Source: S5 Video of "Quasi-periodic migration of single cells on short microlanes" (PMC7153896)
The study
The authors film single human breast cancer cells (MDA-MB-231) confined on short, stripe-shaped fibronectin lanes (microlanes) printed on a dish and surrounded by a PEG-coated, cell-repellent surface. They measure how the cells move and compare this with computer simulations. Some lanes have differently shaped ends: round, blunt, sharp or concave.

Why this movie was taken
It is a close-up of one live cell at the end of a lane with concave tips. Lanes are 20 µm wide. The cell was transfected with LifeAct-GFP mRNA; LifeAct binds actin, so green shows where F-actin is. The fibronectin pattern and the PEG area are not visibly outlined in the frames. Single panel, fluorescence only. The clock (h:min:s) runs from 00:00:00 to 00:20:00 over 61 frames, about 20 s apart. Scale bar 10 µm. No drug treatment is mentioned.

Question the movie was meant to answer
What happens to the shape of the cell edge and to the distribution of actin when a cell is at a lane end with this geometry?

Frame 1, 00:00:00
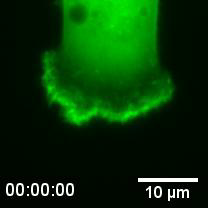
This is the front of a single MDA-MB-231 cell, a migratory breast cancer line, at the end of a fibronectin lane. Such cells normally advance by Arp2/3-driven assembly of branched actin just under the membrane of a thin lamellipodium. Integrins grip fibronectin behind the edge, so polymerisation pushes the membrane forward instead of only driving actin rearward, while myosin contraction and membrane tension oppose spreading. PEG offers no such grip, so the concave tip tests how the edge and its actin adapt when adhesive support runs out unevenly across the front.

At the start, the cell is polarised toward the tip and has a spread lamellipodium. LifeAct concentrates in a rim about 2 µm deep along the fan-shaped front, marking a dense F-actin network, probably an actively polymerising one. Behind it lies a dim zone, consistent with a thin lamella poor in F-actin; the bright body probably owes much of its signal to thickness and unbound probe. The fan spans about 22 µm against 16 µm for the straight-sided body, slightly more than the lane width, so its flanks may overhang PEG, though the pattern is not visible. The front is already uneven, with two actin-rich lobes flanking a shallow notch. Whether these lobes are protruding or retracting, one frame cannot say.

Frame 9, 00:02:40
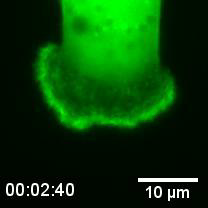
The cell's front is still creeping forward, but only slightly, while the body behind it catches up. The front centre gains about 1 µm, one flank widens by a similar amount and the opposite flank barely moves. Net protrusion is therefore well under 1 µm/min, as expected if polymerisation is nearly balanced by retrograde flow, membrane tension and weak grip, though flow cannot be measured here.

The LifeAct rim persists but keeps remodelling. The widening flank alternates between ragged and smooth, and the notch deepens to about 1:00, shallows, deepens again near 1:40, then shallows by 2:00, always by around half a micrometre. This fits local bouts of protrusion and retraction, so the two lobes noted at the start are not yet a stable imprint of the concave tip.

A dark, probe-excluding inclusion, probably a vacuole, travels about 2 µm toward the tip, mostly after 1:20, along with the bright body margin. Thicker cytoplasm is moving forward, probably by contraction or pressure-driven flow, which would also explain the body's rising signal without new F-actin.

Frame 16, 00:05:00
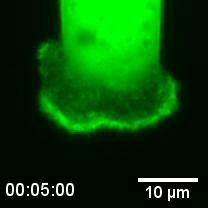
The cell is withdrawing F-actin from one side of its lamellipodium while keeping the rim along the tip-facing edge. On the flank that reaches furthest back along the body, the LifeAct rim is continuous until about 3:20, thins by 4:00 and breaks up by 4:40, leaving only a faint patch at its rear corner. The membrane there hardly retracts, so the actin network has probably been disassembled faster than it was rebuilt, perhaps by local loss of Arp2/3 activity with cofilin turnover. Bleaching is unlikely, since the neighbouring rim stays bright, but the edge could have ruffled out of focus. If this flank overhangs PEG, poor integrin support might explain the loss.

Across the front, net advance is only about 0.5 µm. The notch flickers, then from 4:20 holds as a broader, actin-lined concavity between the two lobes. This could be an early match to the concave tip, though the pattern is unseen. The vacuole and body margin move forward another 2 µm or so, narrowing the lamella.

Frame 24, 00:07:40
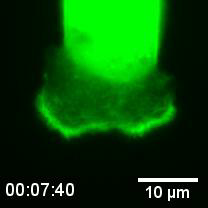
The cell is now confining its F-actin to the tip-facing edge on both sides. The rear-corner patch on the first flank brightens briefly at 5:20 and is gone by 6:20. The opposite flank holds its rim until then, frays at 6:40 and is largely dark at its rear by 7:40. A faint, slightly drawn-in lamella persists at both flanks, so disassembly again seems to outpace collapse. Sequential loss on both sides makes poor grip beyond the lane edge more plausible, although competition for Arp2/3 or actin monomers could also favour the front.

Both lobes advance just under 1 µm and become more angular. The edge between them lags a little, flattens at 6:40, then dips again with a thinner LifeAct rim. Weaker net assembly there could reflect missing fibronectin in the concavity, but the notch is still fluctuating.

The thick body reverses. Its margin gains about another 1 µm until 6:00, then sharpens and recedes by a similar amount, and the vacuole backs up by about 0.5 µm. Forward cytoplasmic flow has therefore turned around while the lobes go on advancing, which widens the lamella. Cortical contraction at the front, or easing of pressure from the rear, could do this.

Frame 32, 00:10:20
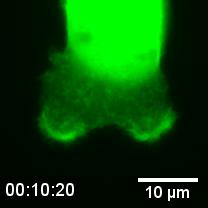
The cell has split its single leading edge into two actin-rich protrusions joined by a mostly quiet, concave edge. The LifeAct rim between the lobes pinches at 8:00 and is nearly gone by 8:40. The concavity then widens and persists to 10:20, so this is no longer the earlier flicker. The lobes advance just under 1 µm and their tips move roughly 3 µm apart. The edge between them falls back about 1 µm in two steps: with the rim loss to 8:40, then, after a small forward bout with a faint actin band near 9:40, again at 10:00–10:20. The notch more than doubles in depth.

Branched-actin assembly has probably collapsed where fibronectin is missing, leaving membrane and cortical tension to draw the free edge into an arc between two adherent lobes. Epithelial sheets often form contractile actin cables at concave edges and over non-adhesive gaps [PMC10482382], but no lasting one is evident here.

The first flank regains a thin, ragged rim around 8:40–9:00, but only partway back, well short of its old rear corner, and loses most of it by 10:00. Its earlier loss was therefore partly reversible. The thick body pulls back another 0.5 µm or so until about 9:00, then recovers, so the central rim collapses while cytoplasm withdraws from it.

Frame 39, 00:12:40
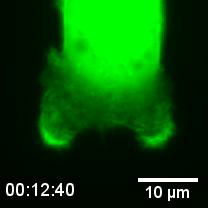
The cell is concentrating F-actin into two narrower protrusions, and their divergence now looks more like a loss of inner sides than outward spreading. The LifeAct rim disappears from the notch-facing side of each lobe, first and most clearly on the first flank from 10:40, while the outer limits of the fan stay about 23–24 µm apart. The notch widens from roughly 6 to 10 µm and becomes flat-bottomed.

Both lobes advance about 1 µm throughout. The notch floor instead falls back another 0.5 µm to 11:20, when the notch is about 4 µm deep, and then creeps forward by nearly 1 µm to 12:40. The concave edge is thus not frozen, but it makes little net progress while its neighbours protrude. This fits fibronectin prongs supporting branched-actin assembly on either side of PEG, though the pattern remains unseen.

A thin LifeAct line borders the notch floor, clearest at 12:20 and fainter by 12:40. It may be an early cortical actin bundle under tension, but it is not yet persistent.

Patchy F-actin returns along the first flank, again showing reversible loss. The vacuole and body margin resume moving forward, by 1.5–2 µm, narrowing the central lamella.

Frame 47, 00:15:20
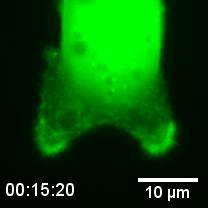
The cell's free edge between the two protrusions has become a smooth arc, probably set by tension, while actin assembly continues at the lobe tips. The flat notch floor rounds by about 13:40 and then barely moves. Both lobes advance just over 1 µm, so the notch deepens from roughly 4 to over 5 µm. A faint LifeAct line follows much of the arc through several frames to 15:20, strengthening the case for a thin cortical actin bundle. In U2OS cells, arcs between adhesions reflect a balance of line tension along the edge and cortical surface tension [PMC8391736]; myosin's role here is untested.

The second flank briefly rebuilds F-actin to its rear at 13:40–14:00. This becomes a doubled band, then a short inner streak at 14:20, and is gone by 15:00, suggesting a ruffle folding back where the edge lacks grip. Both flanks now taper from lobe to body. The body margin advances only about 1 µm and the vacuole about 0.3 µm, so forward movement of the thick cytoplasm has slowed and is mostly a spreading of its front.

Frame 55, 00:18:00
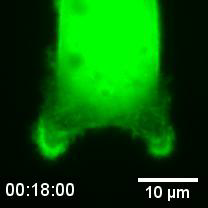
The cell is trimming its two protrusions into narrow, actin-capped prongs, while the free edge between them stays stalled. The second lobe narrows from about 6 to 4.5 µm, mainly because its inner side draws in between 16:20 and 17:00. Both tips advance only about 0.5 µm, so they may be nearing the limit of adhesive support. The notch floor barely moves but flattens and squares off, with small LifeAct-positive kinks along it by 18:00, perhaps residual attachments or tiny protrusions. Its actin line varies along its length, so a uniform tension-bearing cable remains unproven.

The second lobe repeatedly shows F-actin bands and spots behind its rim, consistent with ruffling or retrograde flow. A streak along its flank at 17:40 has largely gone by 18:00, while the first flank's patchy F-actin fades after 16:40.

The thick body surges forward again. The vacuole and the body margin both advance just over 2 µm, and smaller inclusions nearer the front move in the same direction by 1–2 µm, so the cytoplasm travels largely as a block at roughly 0.8 µm/min. Because the middle edge does not yield, the central lamella shrinks from about 4 to 2 µm.

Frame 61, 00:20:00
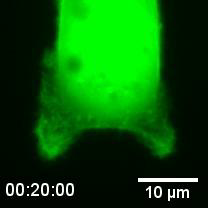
The cell has stalled at both prong tips, and the dense F-actin there is loosening into a weaker, broader network. Neither tip gains measurable ground. The first lobe's LifeAct cap splits into bands, briefly recompacts at 18:40–19:00, then dims and spreads inward by 20:00; the second is mottled from 18:20. Assembly probably now only offsets retrograde flow and disassembly, as expected near the adhesive limit. Bleaching or focus may contribute, but the faint lamella and notch edge stay clear.

The free edge is smooth by 18:20, so the kinks seen at 18:00 were short-lived rather than lasting attachments. It keeps a thin LifeAct line and flares smoothly into the prongs, supporting tension-shaped membrane between two anchors. Its floor advances only about 0.5 µm, and the body margin, vacuole and small inclusions now gain only about as much. Cytoplasmic flow has therefore slowed sharply as the thick body closes on the stalled edge.

Both flanks still ruffle: a streak lines the second at 18:40–19:00, and a small loop appears at the first's rear corner. Overall, F-actin has shifted from one continuous front to two tips flanking a stalled arc, probably following the unseen concave fibronectin.

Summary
This MDA-MB-231 cell probably advances by branched-actin assembly at a lamellipodium gripping fibronectin, opposed by membrane tension and contractility. LifeAct at first marked one fan-shaped rim with a shallow, flickering notch (0:00–7:40). From about 3:20 the flanks lost F-actin, with intermittent returns. By 8:40 the rim between the lobes had nearly gone, and by 10:20 two actin-rich protrusions flanked a mostly quiet concave edge. Actin then disappeared from the lobes' inner sides (from 10:40), leaving narrow prongs with actin at their tips.

Overall, the prong-facing front advanced nearly 6 µm. The middle edge gained about 2 µm by 6:40, fell back by roughly 1.5 µm between about 8:00 and 11:20, then regained only about 1 µm, so the notch deepened from about 1 to 5 µm. The thick body moved in bouts: forward to 6:00, back by 1–1.5 µm to about 9:00, then forward again, its vacuole moving roughly 8 µm in all. By 20:00 both tips had stalled, their F-actin was looser and dimmer, and the body had slowed. Assembly, adhesion and tension had probably reached near balance, although the flanks were still remodelling.

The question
The cell edge changes from a broad convex fan into two prongs joined by a smooth inward arc, and F-actin moves from a continuous rim to the prong tips. The arc keeps only a thin LifeAct line. Frames at 0:00 and 5:00 show the continuous rim, 8:40–10:20 the split, and 15:20 the clearest final arrangement; 20:00 shows the shape persisting as the tip actin weakens. The movie answers clearly for the sequence in this cell, but only partly for its cause. The shape fits a concave tip, yet the fibronectin is not visible. The study's companion movie of a cell on a sharp tip (S6) shows F-actin gathered at a single point and at its two shoulders, which supports an effect of tip shape, but that is one cell per shape. The tip actin there also fades and returns, so the late weakening here need not be final.

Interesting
First, F-actin loss comes before the wide, deep arc: the middle rim thins from about 7:20 and fades by 8:40, whereas the notch keeps widening and deepening for minutes afterwards. The first retreat of the edge, however, overlaps the fading from 8:00. Lost adhesion may switch off Arp2/3 assembly, with tension then shaping the edge. The overall order is fairly certain, the mechanism is not. Imaging Arp2/3, paxillin and labelled fibronectin together would test it.

Second, the free edge stays smooth with only a thin, uneven LifeAct line. Membrane and cortical tension may suffice without a strong actomyosin cable. Confidence is moderate, since a fine cable could be unresolved. Myosin imaging, blebbistatin and laser cutting of the edge could distinguish these.

Third, the thick body withdraws just as the central rim collapses, then advances again to within about 2 µm of the stalled edge. Cytoplasmic flow and central protrusion may be linked at first, through a shared pulse of contraction or a drop in pressure, and uncoupled later. The movements are clear, but the link and its driver are guesses. Tracking inclusions and rear contraction in more cells, with and without myosin inhibition, would test this.

